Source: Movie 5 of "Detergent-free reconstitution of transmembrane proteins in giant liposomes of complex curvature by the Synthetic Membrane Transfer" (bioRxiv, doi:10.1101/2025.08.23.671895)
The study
The authors develop a way to put purified transmembrane proteins into giant unilamellar vesicles (GUVs). Proteins held in styrene-maleic acid (SMA) particles are enclosed in the inner solution while the GUVs form by inverted emulsion. It can be combined with DNA nanostars that reshape GUVs. One protein tested is Drosophila Mic10b, a hairpin membrane protein of the mitochondrial MICOS complex. This is a cell-free system.

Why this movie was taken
It is part of the tests of Mic10 on membranes of different shapes. It shows a nanotube, a thin membrane tube emanating from a GUV. Green is GFP fluorescence from Mic10 fused to split GFP. Epifluorescence time lapse, 1/3 frame per second (one frame every 3 s). The caption describes a merge with brightfield, but the sample frame seen shows only green on a dark background. Single panel, preceded by a text card; no printed clock or scale bar seen. Whether nanostars were used here is not stated.

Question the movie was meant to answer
How is the Mic10 signal distributed on the GUV and nanotube membrane, and does this change over time?

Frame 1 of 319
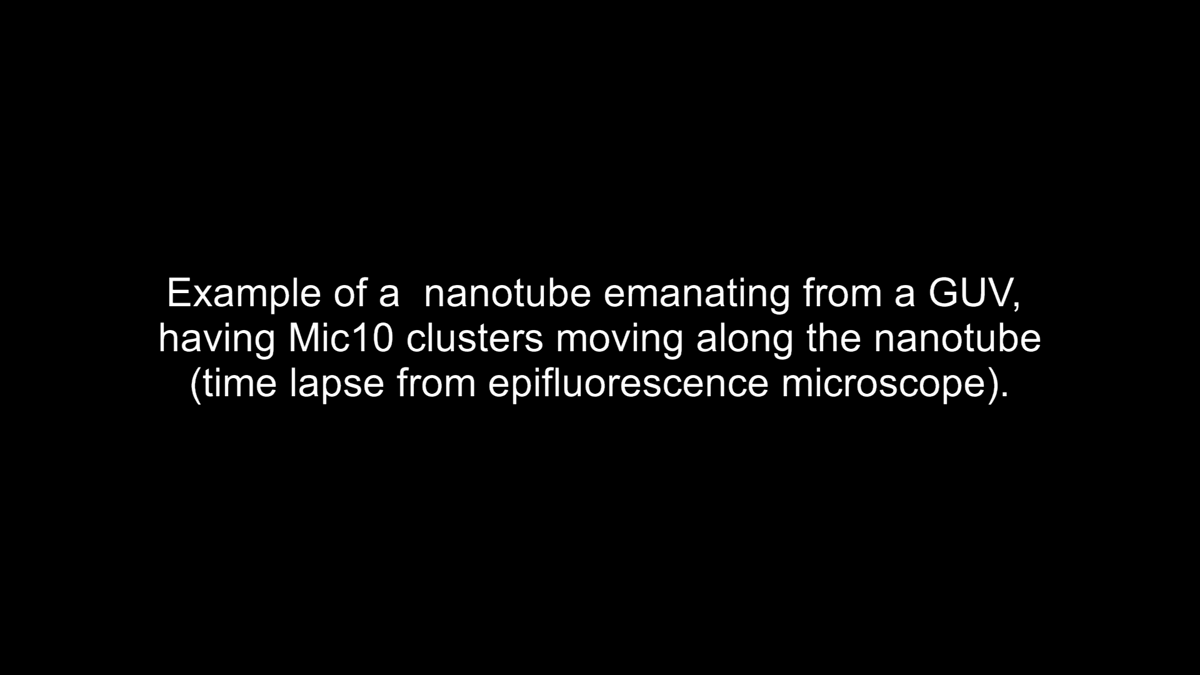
The system is a cell-free membrane: a giant liposome carrying purified Drosophila Mic10b, with a thin lipid tube drawn out from its surface. In mitochondria, Mic10 is a small hairpin protein of the inner membrane. Work in other systems shows that it oligomerises through glycine-rich motifs in its transmembrane segments and helps bend the membrane at crista junctions, where narrow necks join the cristae to the boundary membrane. Here SMA particles deliver the protein to the bilayer without detergent, and split GFP fused to Mic10 reports where it sits. No other MICOS subunits, cytoskeleton, motors or ATP are expected, so any movement should come from diffusion, membrane flow, or fluctuation and drift of the tube itself.

The vesicle and its nanotube offer Mic10 nearly flat and strongly curved membrane within one continuous bilayer. The test is whether the protein spreads evenly or gathers into assemblies, and whether these stay put, exchange or merge over time. Brightness alone will not prove curvature preference, because a tube is thinner than the optical resolution.

The system's state cannot be judged yet: this frame is only a title card. It announces Mic10 clusters moving along the nanotube, a claim the coming frames must support.

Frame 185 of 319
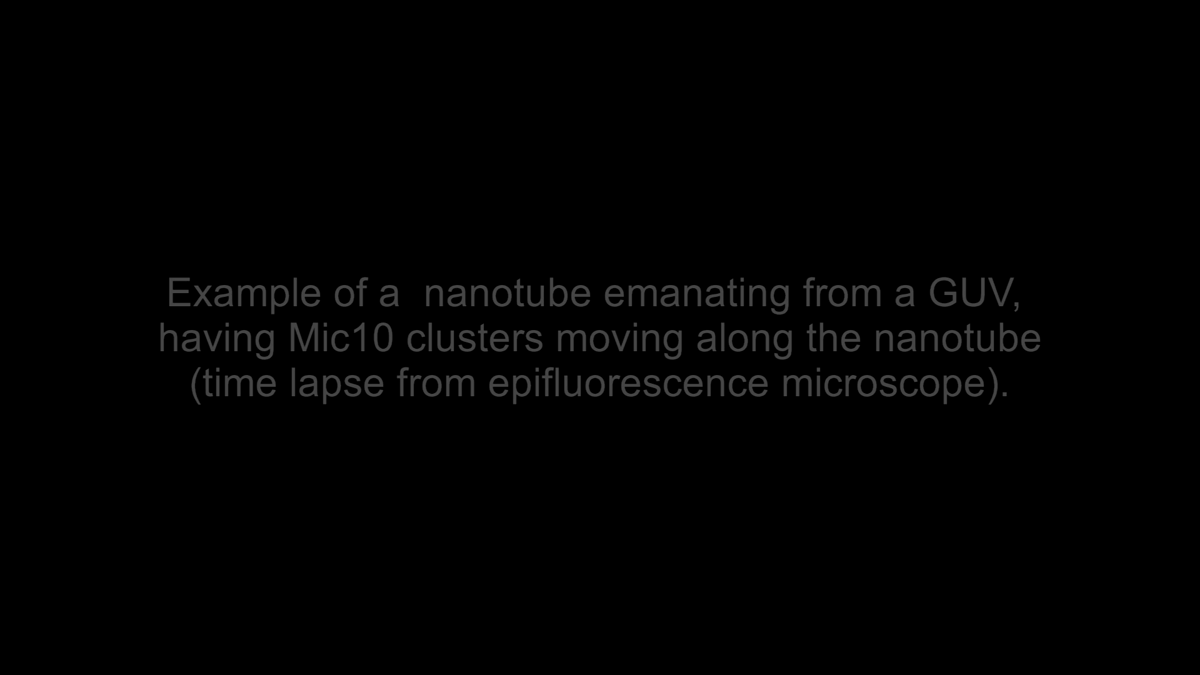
The Mic10 membrane is still out of view: the title card is only fading out, so no vesicle, nanotube or protein signal can be read, and the fade is an edit, not a loss of GFP. The card's long hold also means that frame number does not measure the age of the liposome, and biological time should be counted at 3 s per microscope image only from the first fluorescence frame.

That interval sets what motion can be resolved. In other giant liposomes, single membrane proteins diffuse at several square micrometres per second (PMC5579168), so unclustered Mic10 would probably blur into an even signal along the tube. Only larger, slower assemblies should be trackable from one image to the next. Clusters that wander independently would point to diffusion, whereas clusters that shift together would suggest lipid flow or movement of the whole tube.

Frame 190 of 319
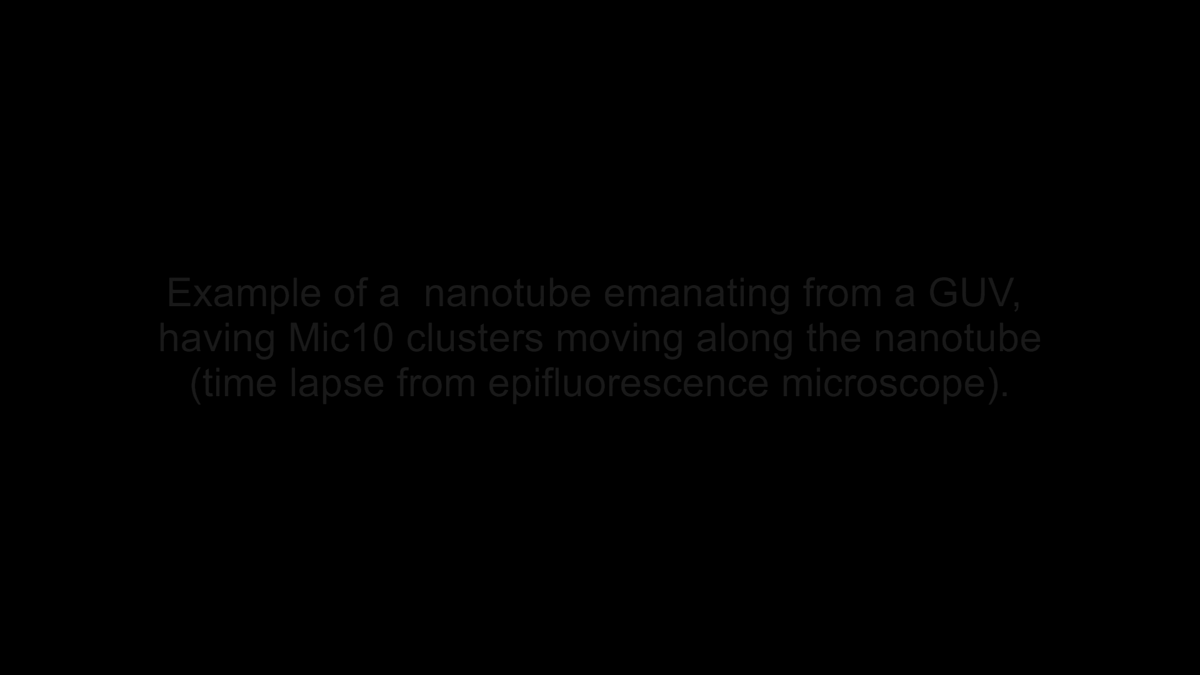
The Mic10 membrane has still not appeared: only the last of the title card's fade remains, with no GFP signal behind the text even when brightened. This interval therefore says nothing about whether the protein is clustered, where it sits or whether it moves, and the clusters named on the card remain the authors' claim.

One point will matter when the first fluorescence image arrives. Split GFP glows only where its two fragments have joined, so the signal will report complemented Mic10 rather than all the protein present. A bright spot on the tube could be an oligomeric assembly, but it could also be a small swelling of the tube or a vesicle stuck to it, both of which pack more labelled membrane into one spot. Without a separate lipid marker, GFP alone probably cannot tell these apart.

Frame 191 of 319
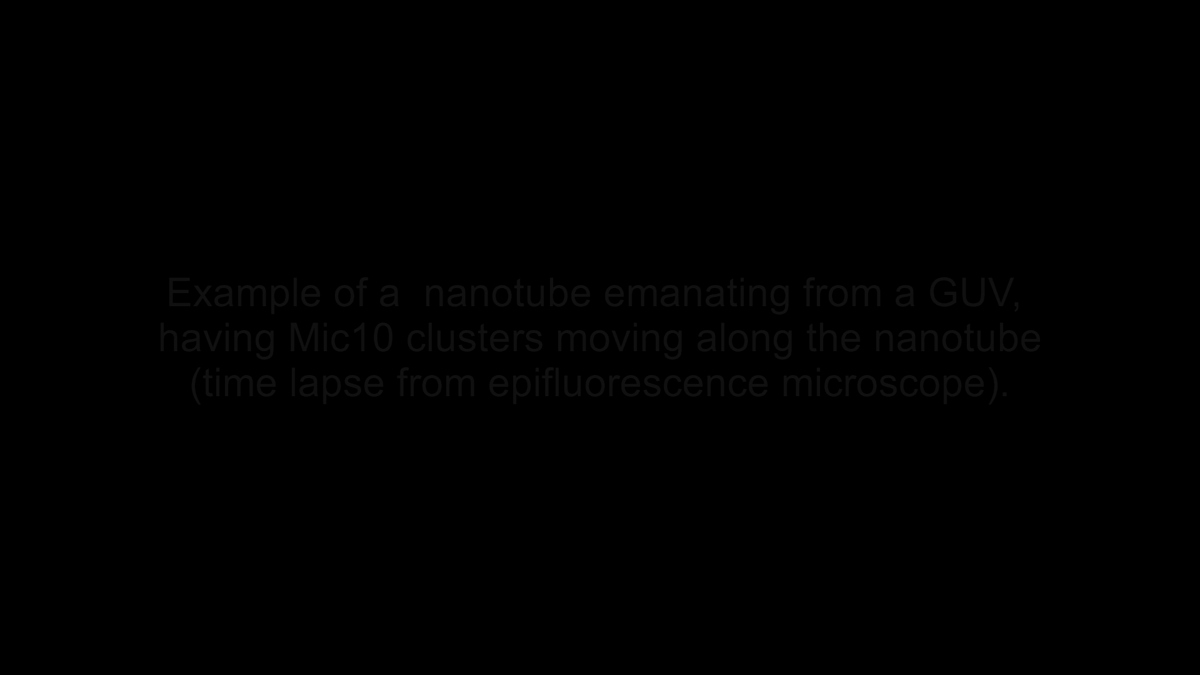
The Mic10 membrane is still not in view: the title card has only dimmed a little further, and no vesicle, nanotube or GFP signal shows behind the text even when brightened. The interval therefore adds nothing about how the protein is distributed or whether it moves, and the fading is an edit rather than bleaching or loss of protein. Whether Mic10 spreads evenly or forms mobile clusters on the tube remains to be tested once the first fluorescence image appears.

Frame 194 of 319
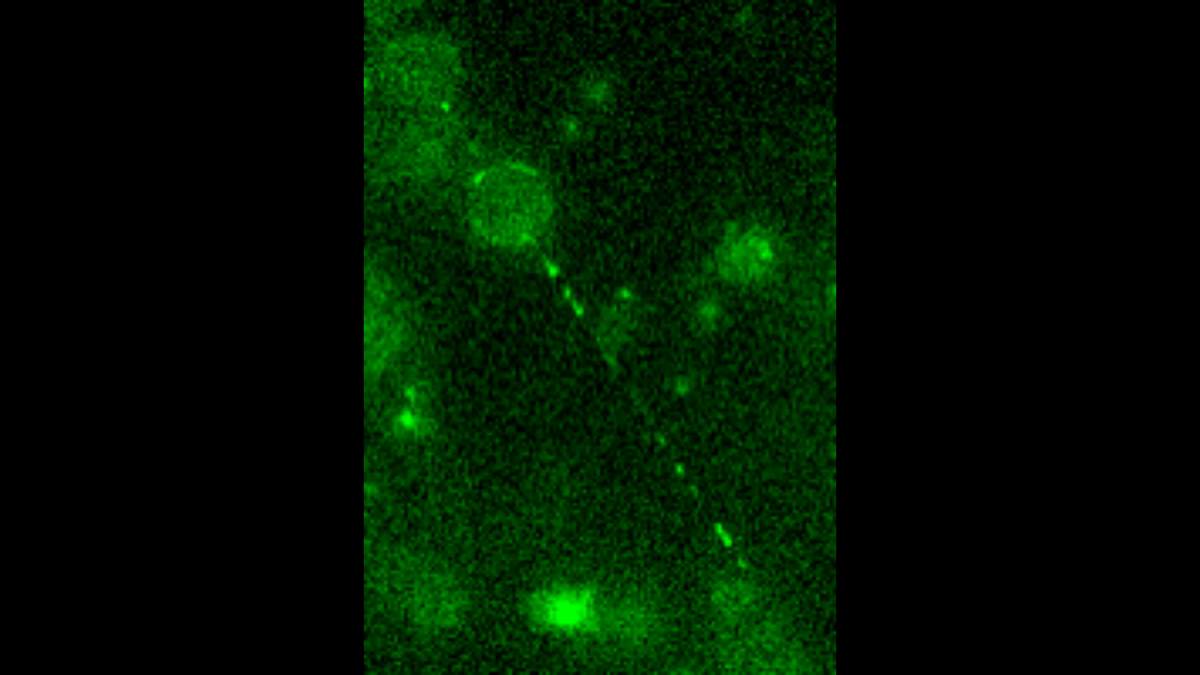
Mic10 is unevenly distributed along the nanotube in this first fluorescence image. GFP forms separate spots and short rods, several near the GUV, one about three-fifths of the way along and others toward the far end, with faint or undetectable signal between them. This supports the card's claim of clusters, though not yet of movement. The rods may be extended assemblies, neighbouring clusters that are not resolved, or clusters sliding during the exposure. The dim stretches could hold little protein or lie slightly out of focus.

The tube runs nearly straight for about five GUV diameters toward a blurred body, so it is probably under tension and perhaps anchored there. On the opposite side, a bright spot at the edge of a neighbouring vesicle and a fainter one between the two vesicles fall on the same line, so membrane may continue beyond this GUV.

On the GUV, Mic10 gives a weak rim with brighter patches, so clustering may not require a tube. The haze across the vesicle is probably membrane above and below focus, but SMA particles enclosed in the lumen that have not delivered their protein could also contribute. This image sets time zero for tracking.

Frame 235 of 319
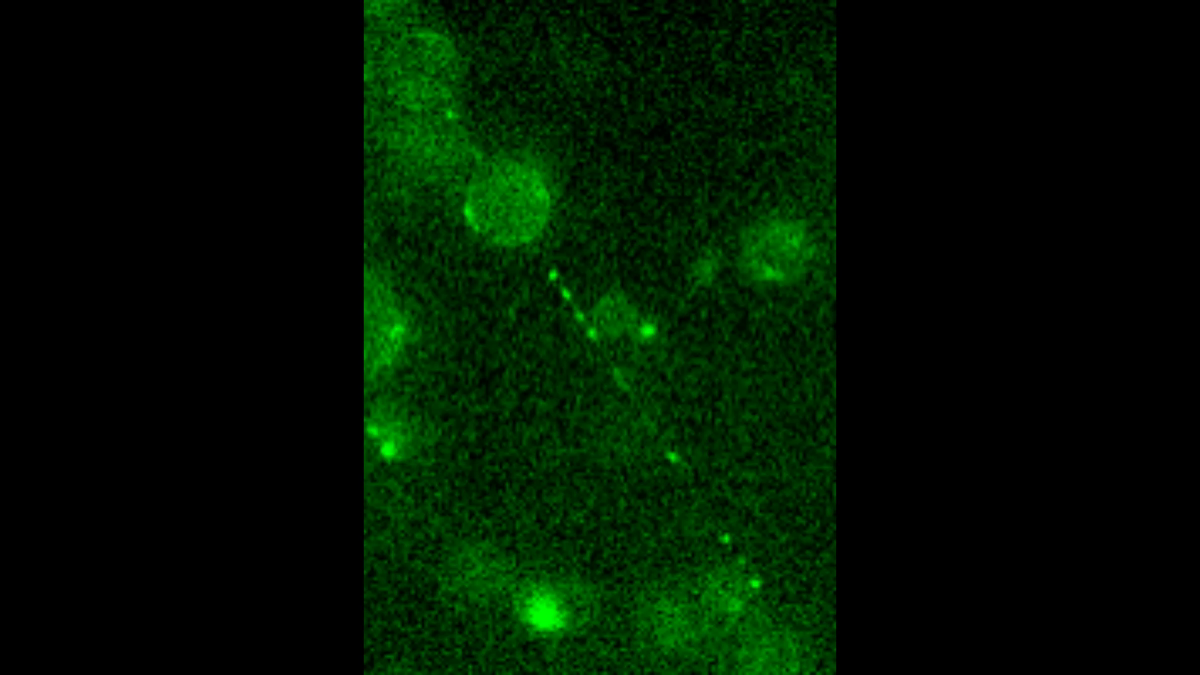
Mic10 assemblies on the nanotube are mobile, and they move relative to one another within seconds: each 3 s image is held for several frames, so this interval covers only about 18 s. At the far end, the rod shortens to a single spot, reappears as a close pair, then opens into two spots about 0.6 GUV diameters apart, as the outer one moves away and the inner one stays nearly in place. The mid-tube spot ends slightly closer to the GUV. Displacements in opposite directions argue against uniform lipid flow or drift of the whole tube and favour one-dimensional, diffusion-like motion. The tube axis stays nearly fixed while neighbouring liposomes drift.

Near the GUV, the group resolves into a row of four spots and widens from about half to about four-fifths of a GUV diameter, mainly because its outer end advances. At least some of the earlier rods were therefore probably unresolved neighbours. The spots stay distinct, so lasting fusion is not evident. Their spacing could reflect membrane-mediated repulsion, local confinement or beading of the tube, which GFP alone cannot distinguish.

Bright patches also change position around the GUV rim from one image to the next, through lateral diffusion, vesicle rotation or movement through focus. No cluster is seen crossing between GUV and tube. On the opposite side, one cluster remains close to the neighbouring vesicle's edge in every image, so a second tube segment there is likely.

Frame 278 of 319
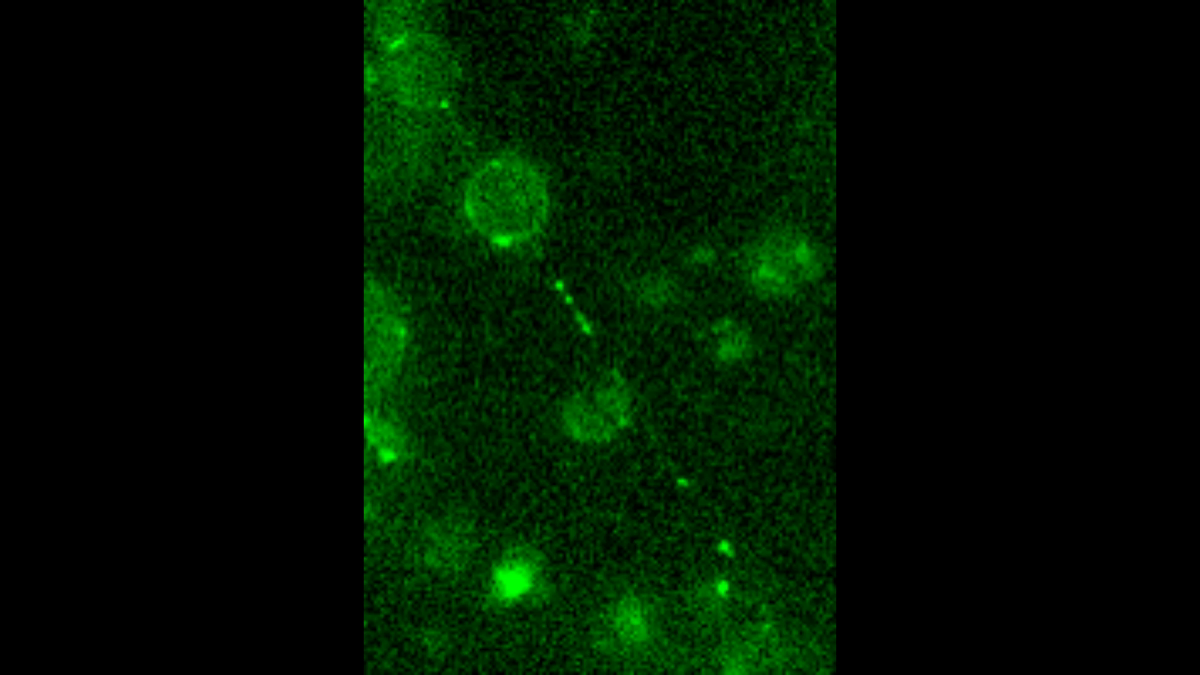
Mic10 assemblies keep shuffling along the nanotube without settling into a fixed pattern over these 24 s. The largest excursion is at the far end: the outer cluster runs on until it is about one GUV diameter from its partner, turns back, and by 36 s after time zero lies so close to it that the two read as one spot, elongated again at the end of the interval. A dimmer spot appears at times between this pair and later beyond it, so assemblies may slip past one another. The separate spot lying off the tube axis belongs to a drifting liposome.

Near the GUV, the row of four stretches from about 0.8 to 1.1 GUV diameters as its two outer members move away together, merge into a rod and resolve again, then retracts to about 0.6. Close contact therefore need not mean fusion. A dimmer fifth cluster brightens just beyond the row but stays behind when the row retracts, so it remains a neighbour. The mid-tube spot shifts about a third of a GUV diameter away from the GUV, reversing its earlier drift, as diffusion allows. The varying spacing weakens fixed beading or strong, regular repulsion.

Rim patches relocate around the GUV. On its opposite side, the cluster beside the neighbouring vesicle persists and fainter spots recur between the two vesicles, in line with the tube. No transfer between GUV and tube is visible.

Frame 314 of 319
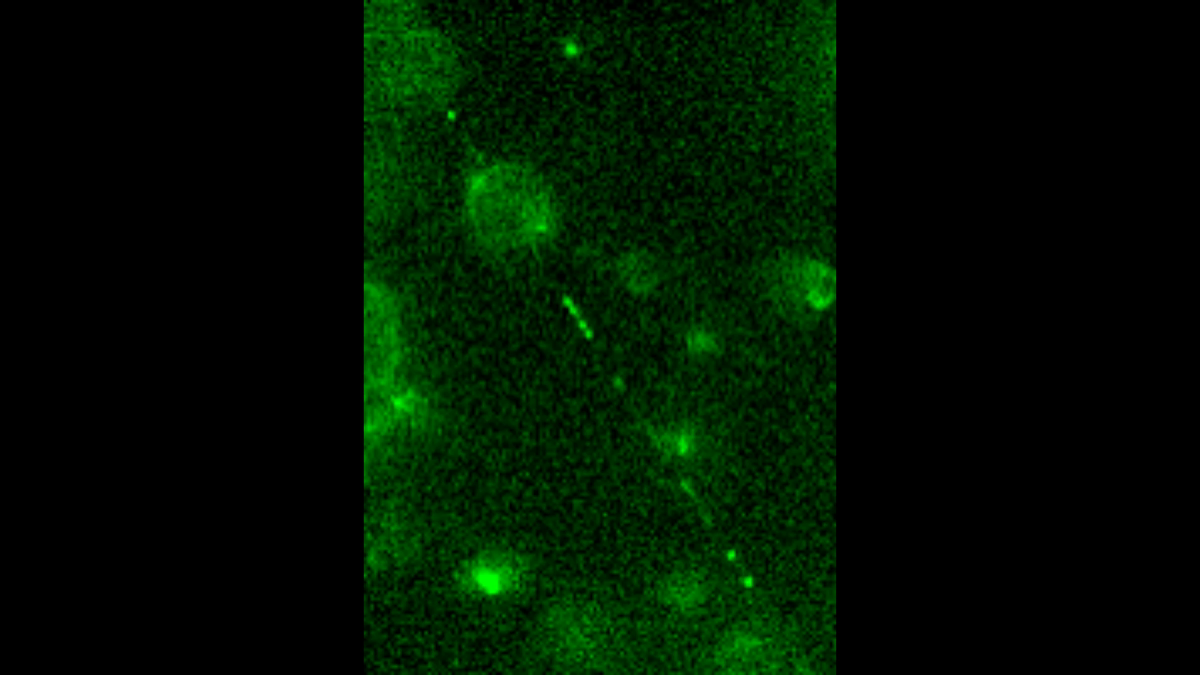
Mic10 assemblies on the nanotube keep moving, and close contact between them proves reversible. Over these 18 s the row nearest the GUV stays countable as four spots while its spacing changes from pairs to nearly even, then to a tight, almost continuous rod under half a GUV diameter long, so each rod is more likely a set of crowded neighbours than one fused body. The crowded four also move partly as a group: all shift away from the GUV by about a fifth to a third of its diameter, then slip partway back, while the dimmer cluster just beyond them and the mid-tube spot do not follow. Such local coupling could come from steric contact, attraction or shared lipid flow around close neighbours, and is not drift of the whole tube.

At the far end, two spots approach, read as one for three images, then separate along the tube axis by about 0.4 GUV diameters. Dimmer signals sometimes stretch into streaks along the tube, perhaps because smaller assemblies move faster during the exposure.

A liposome drifts past mid-tube without visibly bending it, so the two are probably not attached. On the GUV's opposite side, spots and a faint line reach the neighbouring vesicle along the tube's axis, strengthening the case for a second tube or one passing across the GUV. Rim patches move again, with no visible transfer onto the tube.

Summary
Mic10b, placed in a liposome bilayer without detergent, forms discrete assemblies that wander along a membrane nanotube. The cell-free design includes no motors or ATP, so thermal diffusion within a fluid bilayer is the likeliest cause. After the title card, frame 194 sets time zero. Each 3 s image is held for six frames, so frames 194–314 are 21 images spanning about 1 min.

At 0 s, split GFP marked spots and short rods along a straight, probably tense tube about five GUV diameters long, with little detectable signal between them. By 18 s (frame 235), the group near the GUV had become a wider row of four spots, the mid-tube spot lay slightly closer to the GUV and two far-end clusters had separated. By 42 s (frame 278), the row had stretched to about 1.1 GUV diameters and recompacted, the mid-tube spot had reversed direction, and the outer far-end cluster had run out to about one GUV diameter from its partner and returned. By 60 s (frame 314), the four spots formed a tight rod after shifting partly as a group, while the two far-end spots had met and separated again. Mic10 on the GUV stayed a weak, patchy rim whose bright areas shifted.

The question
The movie answers the question partly. Mic10 is clearly uneven on the tube, as separate clusters (frames 194, 235 and 314), and their spacing clearly changes within seconds (194–314). Opposite and reversing displacements along a nearly fixed tube axis favour diffusion over uniform flow or whole-tube drift, although close neighbours move partly together. On the GUV, Mic10 gives a weaker rim with patches that change place between images (194, 235 and 314), but vesicle rotation and focus limit that reading.

The movie does not show whether Mic10 prefers curved membrane, because there is no lipid reference. It also cannot exclude small tube swellings or attached vesicles as the source of some spots. No exchange between GUV and tube was seen.

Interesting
1. Clusters crowd into rods, then separate again, and the row keeps four countable members. Mic10 assemblies may reach a limited size or resist fusion, or the spots may be labelled membrane beads. In cells, Drosophila Mic10b forms clusters at moderate levels and filaments at high levels, depending on its glycine motifs (PMC10803214). A curved protein with little affinity for itself can also separate into dense and bare stretches on a tube, but it did not cluster on the nearly flat GUV (PMC4634128); the rim patches here make self-association plausible. I am fairly confident of the reversibility, but not of the cause. Faster imaging with a lipid dye, single-spot photobleaching and glycine-motif mutants would test this.

2. A faint line with spots joins the GUV's opposite side to a neighbouring vesicle, and it continues the line of the main tube through both vesicle centres (recurring spots in 194–314; the line shows best in averaged images). The GUV is probably held between two tubes, since opposing tensions would align them, but one tube passing over or under it is not excluded. I am confident of the alignment, moderately of the connection. A confocal z-stack with a lipid dye, plus bleaching across the junction, would test continuity.

3. The two necks look different. On the main tube, no bright cluster is tracked within about a third of a GUV diameter of the rim, although rim patches pass the tube's base. On the opposite segment, one cluster stays within about a quarter of a GUV diameter of the neighbouring vesicle for the whole minute. In another movie of this study clusters are reported to sit stably at tube necks, so neck trapping may occur at one end and not the other, or this may be chance. I am confident of the positions, but not of the cause. Longer tracking of many tubes, with FRAP of Mic10 and lipid, would tell.

